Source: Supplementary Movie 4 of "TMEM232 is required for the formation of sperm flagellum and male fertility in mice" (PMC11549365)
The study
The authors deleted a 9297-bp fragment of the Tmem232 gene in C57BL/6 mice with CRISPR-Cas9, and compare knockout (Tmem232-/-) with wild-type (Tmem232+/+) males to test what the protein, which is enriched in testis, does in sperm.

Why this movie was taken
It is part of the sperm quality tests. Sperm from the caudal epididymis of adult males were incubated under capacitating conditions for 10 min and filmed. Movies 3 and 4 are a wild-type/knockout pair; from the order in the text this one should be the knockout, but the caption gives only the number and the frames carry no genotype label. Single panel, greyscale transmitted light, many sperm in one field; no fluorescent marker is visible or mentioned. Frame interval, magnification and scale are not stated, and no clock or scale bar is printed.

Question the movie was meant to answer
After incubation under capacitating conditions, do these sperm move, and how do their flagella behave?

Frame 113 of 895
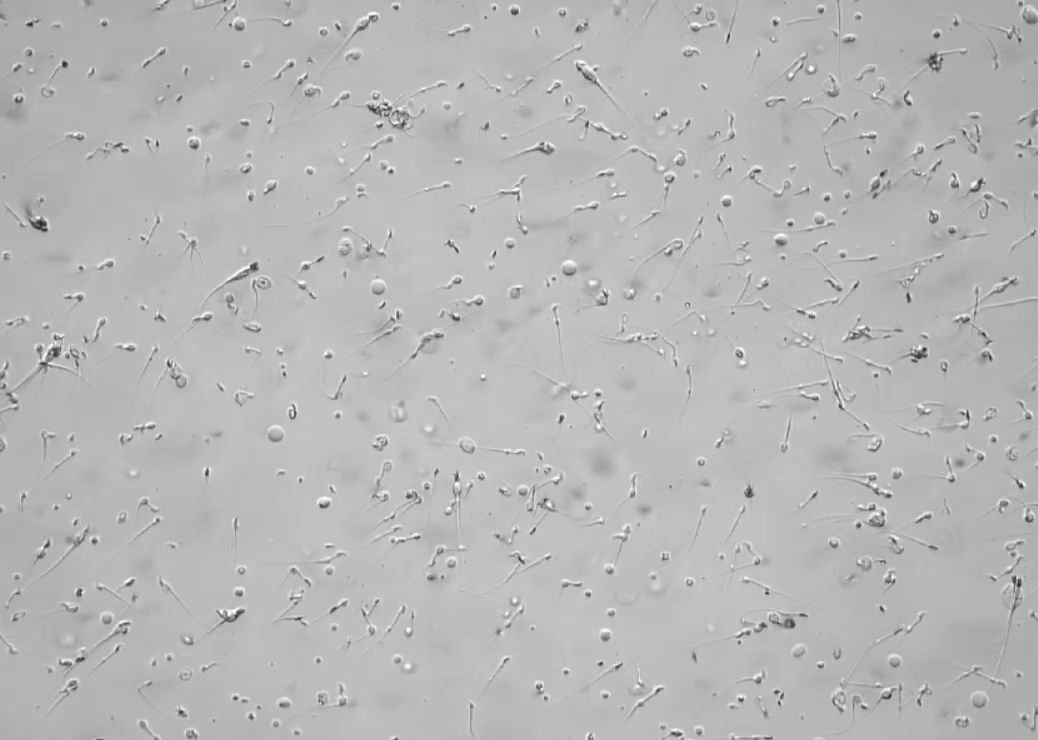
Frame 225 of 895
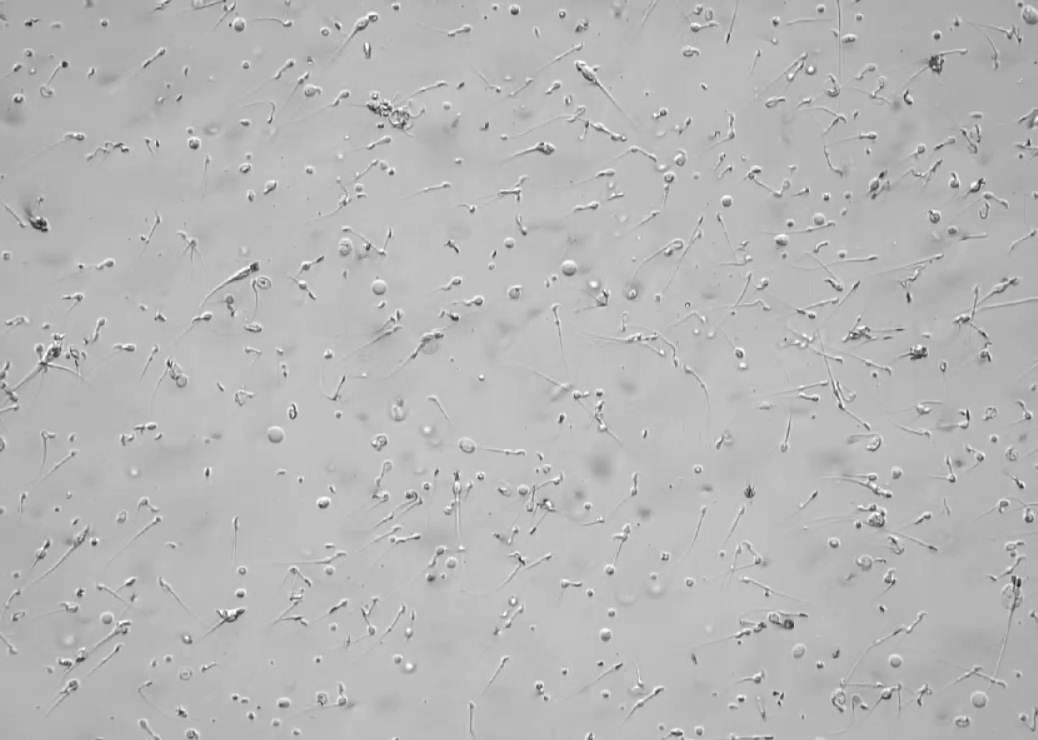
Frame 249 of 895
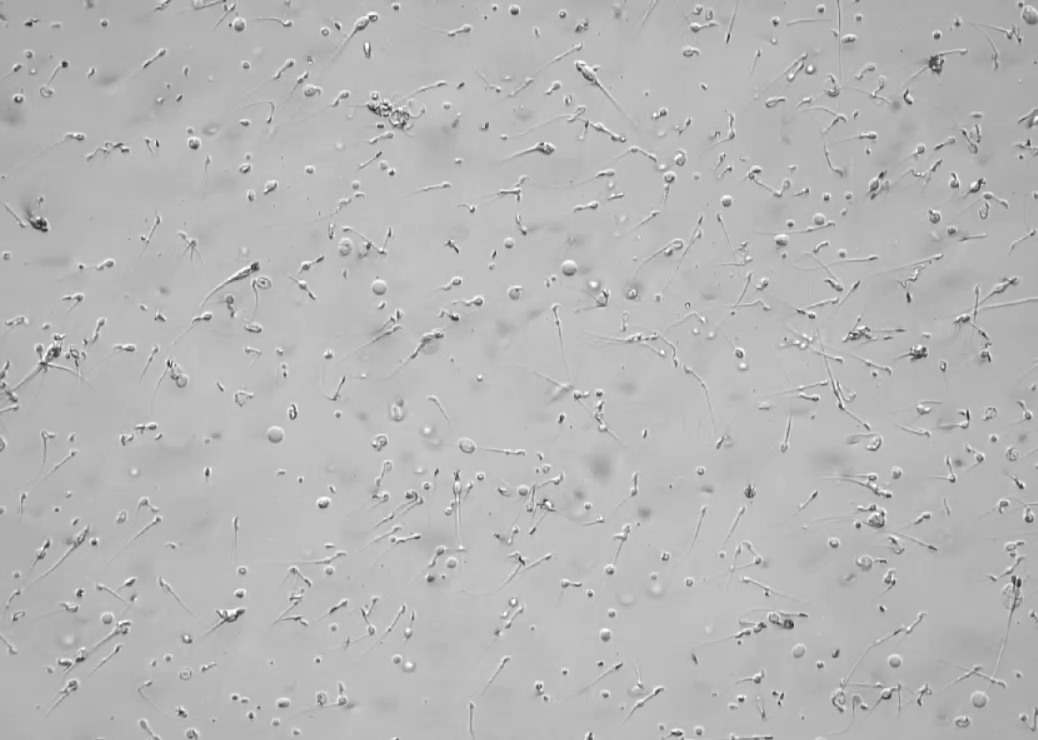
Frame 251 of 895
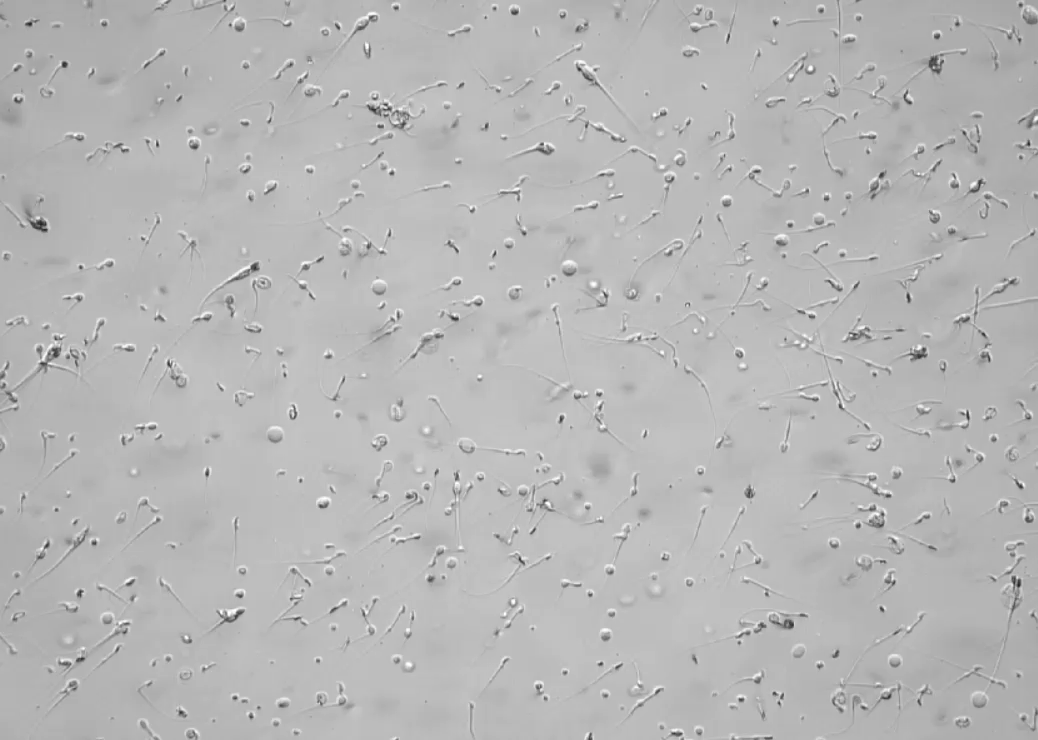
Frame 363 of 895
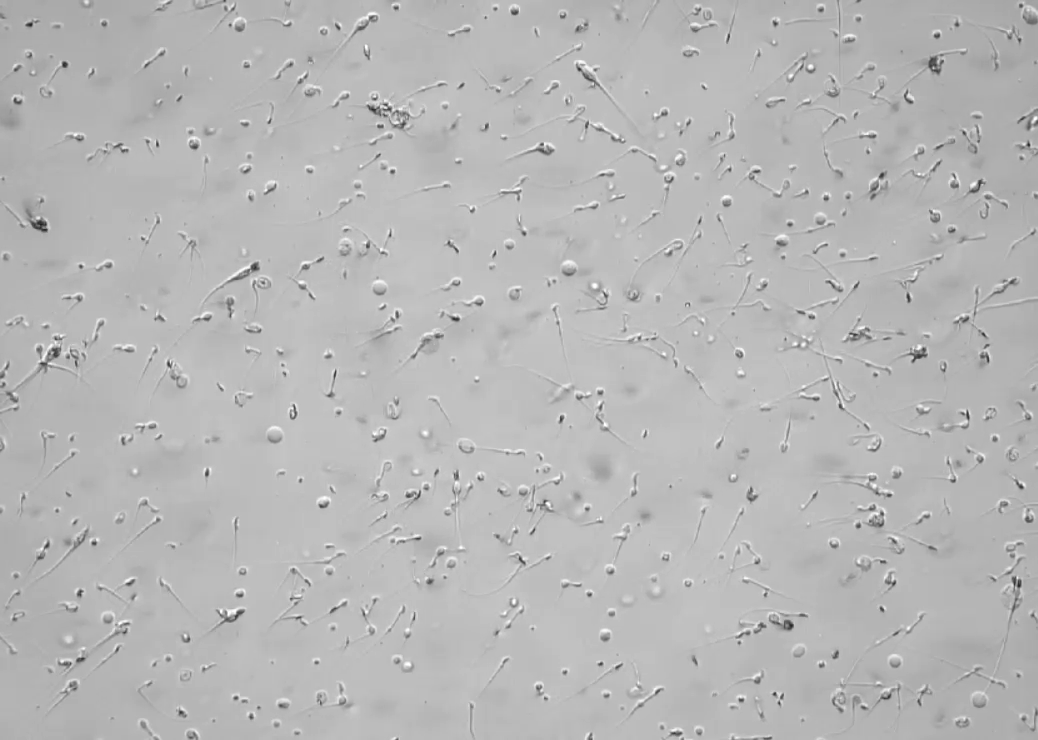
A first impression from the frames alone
All-or-none motility: one vigorous progressive swimmer in an almost wholly inert population. Frames show one sperm crossing the whole field with deep alternating midpiece bends, slowing only at contacts, while nearly every other cell keeps its shape and place. Apart from one tethered beater and a few doubtful twitchers, there is no evident range of slow swimmers. If the genotype is null, a uniform weakening of dynein force would be expected to give many weak beaters. A near-bimodal result suggests (inference) an assembly, remodelling or survival step that occasionally succeeds and then leaves a competent axoneme. A carry-over wild-type cell or mass cell death are alternatives.

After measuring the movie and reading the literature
One sperm swims hard among mostly still neighbours
In one field of mouse sperm described as immobile, a single cell swims strongly from top to bottom while nearly everything else stays in place, but one fast cell cannot show that movement is all-or-none, and other moving sperm in this and the partner movie are tethered or slow.

The tests that would decide the interpretation cannot be run here: genotype of the swimmer, viability of the still cells, ultrastructure of either, and per-cell tracking over many fields. What follows concerns one field and one free swimmer.

That swimmer is real. The paper says that after capacitation Tmem232-/- sperm 'remained immobile', citing this movie. Yet one sperm enters at the top near frame 145 and reaches the bottom near frame 425, covering 779 px at about 2.8 px/frame with strong alternating bends. Background drift is below half a pixel, and no other track crosses the field. Beside it are 316 objects larger than 120 px, debris and droplets included, nearly all in place. Only 0.4% of cell pixels change between decoded frames, against 58% in the presumed wild-type partner; image noise and contrast differ, so only the direction of that gap is secure.

All-or-none motility is not shown. One fast cell is not a class. A second sperm in the field is tethered and beats. In Movie 2, two slow passes at 1.0-1.2 px/frame suggest intermediate movement. Their exit and entry points fit one circling cell, so I count one or two. Frame rate, scale and medium may differ. Measurements also fell short: lateral spectra did not separate fast from slow swimmers, and activity scores form a continuum dominated by compression flicker.

A simpler account is rare residual motility. An independent Tmem232 knockout had 7.667% motile sperm, and its doublet loss rose from 11.64% of sections in testis to 88.77% in cauda. That favours failing maintenance over an assembly step that occasionally succeeds. Against this reading, the same study found no progressive knockout sperm and states that all lacked doublet 7, and the source table lists 0.00±0.00% motile. Variable doublet loss within one genotype is known in Cfap97d1 knockouts. Whether this swimmer kept an intact axoneme is inference. A carried-over wild-type cell is not excluded; nor is widespread death of the still cells.

The opened figures (2, 3, 5) plot no single-cell motility. What is left as new is small: one progressive sperm in a movie assigned to the null, which contradicts a literal 'remained immobile' and fits the same paper's 'almost no motile'.

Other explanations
1. Carry-over wild-type (or other non-null) cell, about 15%. For: one progressive cell, against 0% by CASA. Against: Movie 2 also has rare movement, but slower, so it does not vouch for the Movie 4 cell. Not excluded; needs genotyping.
2. Most still cells are dead and the movers are survivors: about 35% as a contributor, compatible with the main reading. For: many round bodies, clumps and debris. Against: nothing direct; no viability test in the passages read. Not testable here.
3. All-or-none assembly switch, about 7%. For: one vigorous swimmer beside inert cells. Against: 1 tethered beater in Movie 4, one or two slow swimmers in Movie 2, and published doublet loss rising from testis to cauda. Needs per-cell tracking in many fields and males.
4. Mislabelled movie, <5%. Text order assigns Movie 4 to the knockout; frames carry no label.
5. Flow, drift or splice artefact, <1%: still background, continuous track, active bending.

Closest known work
PMC10296807 (opened, passages) is nearest: independent Tmem232 knockout, 7.667% motile versus 82.33%, no progressive sperm, doublet 7 missing in 88.77% of cauda sections. Same: rare residual motility in an infertile null. Left as new: one sperm that swims progressively in a movie assigned to the null, n = 1, genotype unproven.
PMC7444823 (opened, passages): Cfap97d1 knockout with variable loss, often of doublet 4, in stored sperm. Same: axonemes vary within one genotype. Differs: motile and progressive percentages not significantly changed; stalling and altered beat.
PMC10319328 (not opened; search abstract only): Cfap52 knockout, junction defect, decreased motility.
PMC11549365 is the source paper.

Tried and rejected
First automatic tracker caught by static clumps (0.96 px/frame); replaced by a corridor with hand-set waypoints. Lateral spectra do not separate the swimmers: the Movie 4 swimmer's strongest periods (47 and 56 frames) resemble Movie 2's 40-70, with no dominant beat peak, so the beat contrast rests on crops by eye. A head-tip detector locked on a static object. Object activity scores are dominated by flicker and show a continuum, so bimodality is neither shown nor excluded. Whole-field spectra are unreliable (Movie 3 has 34 near-duplicate frames). No µm/s values: scale and frame rate are not given. My earlier wording 'two free sperm' in Movie 2 is withdrawn in favour of one or two. No tool calls remained for further tests.

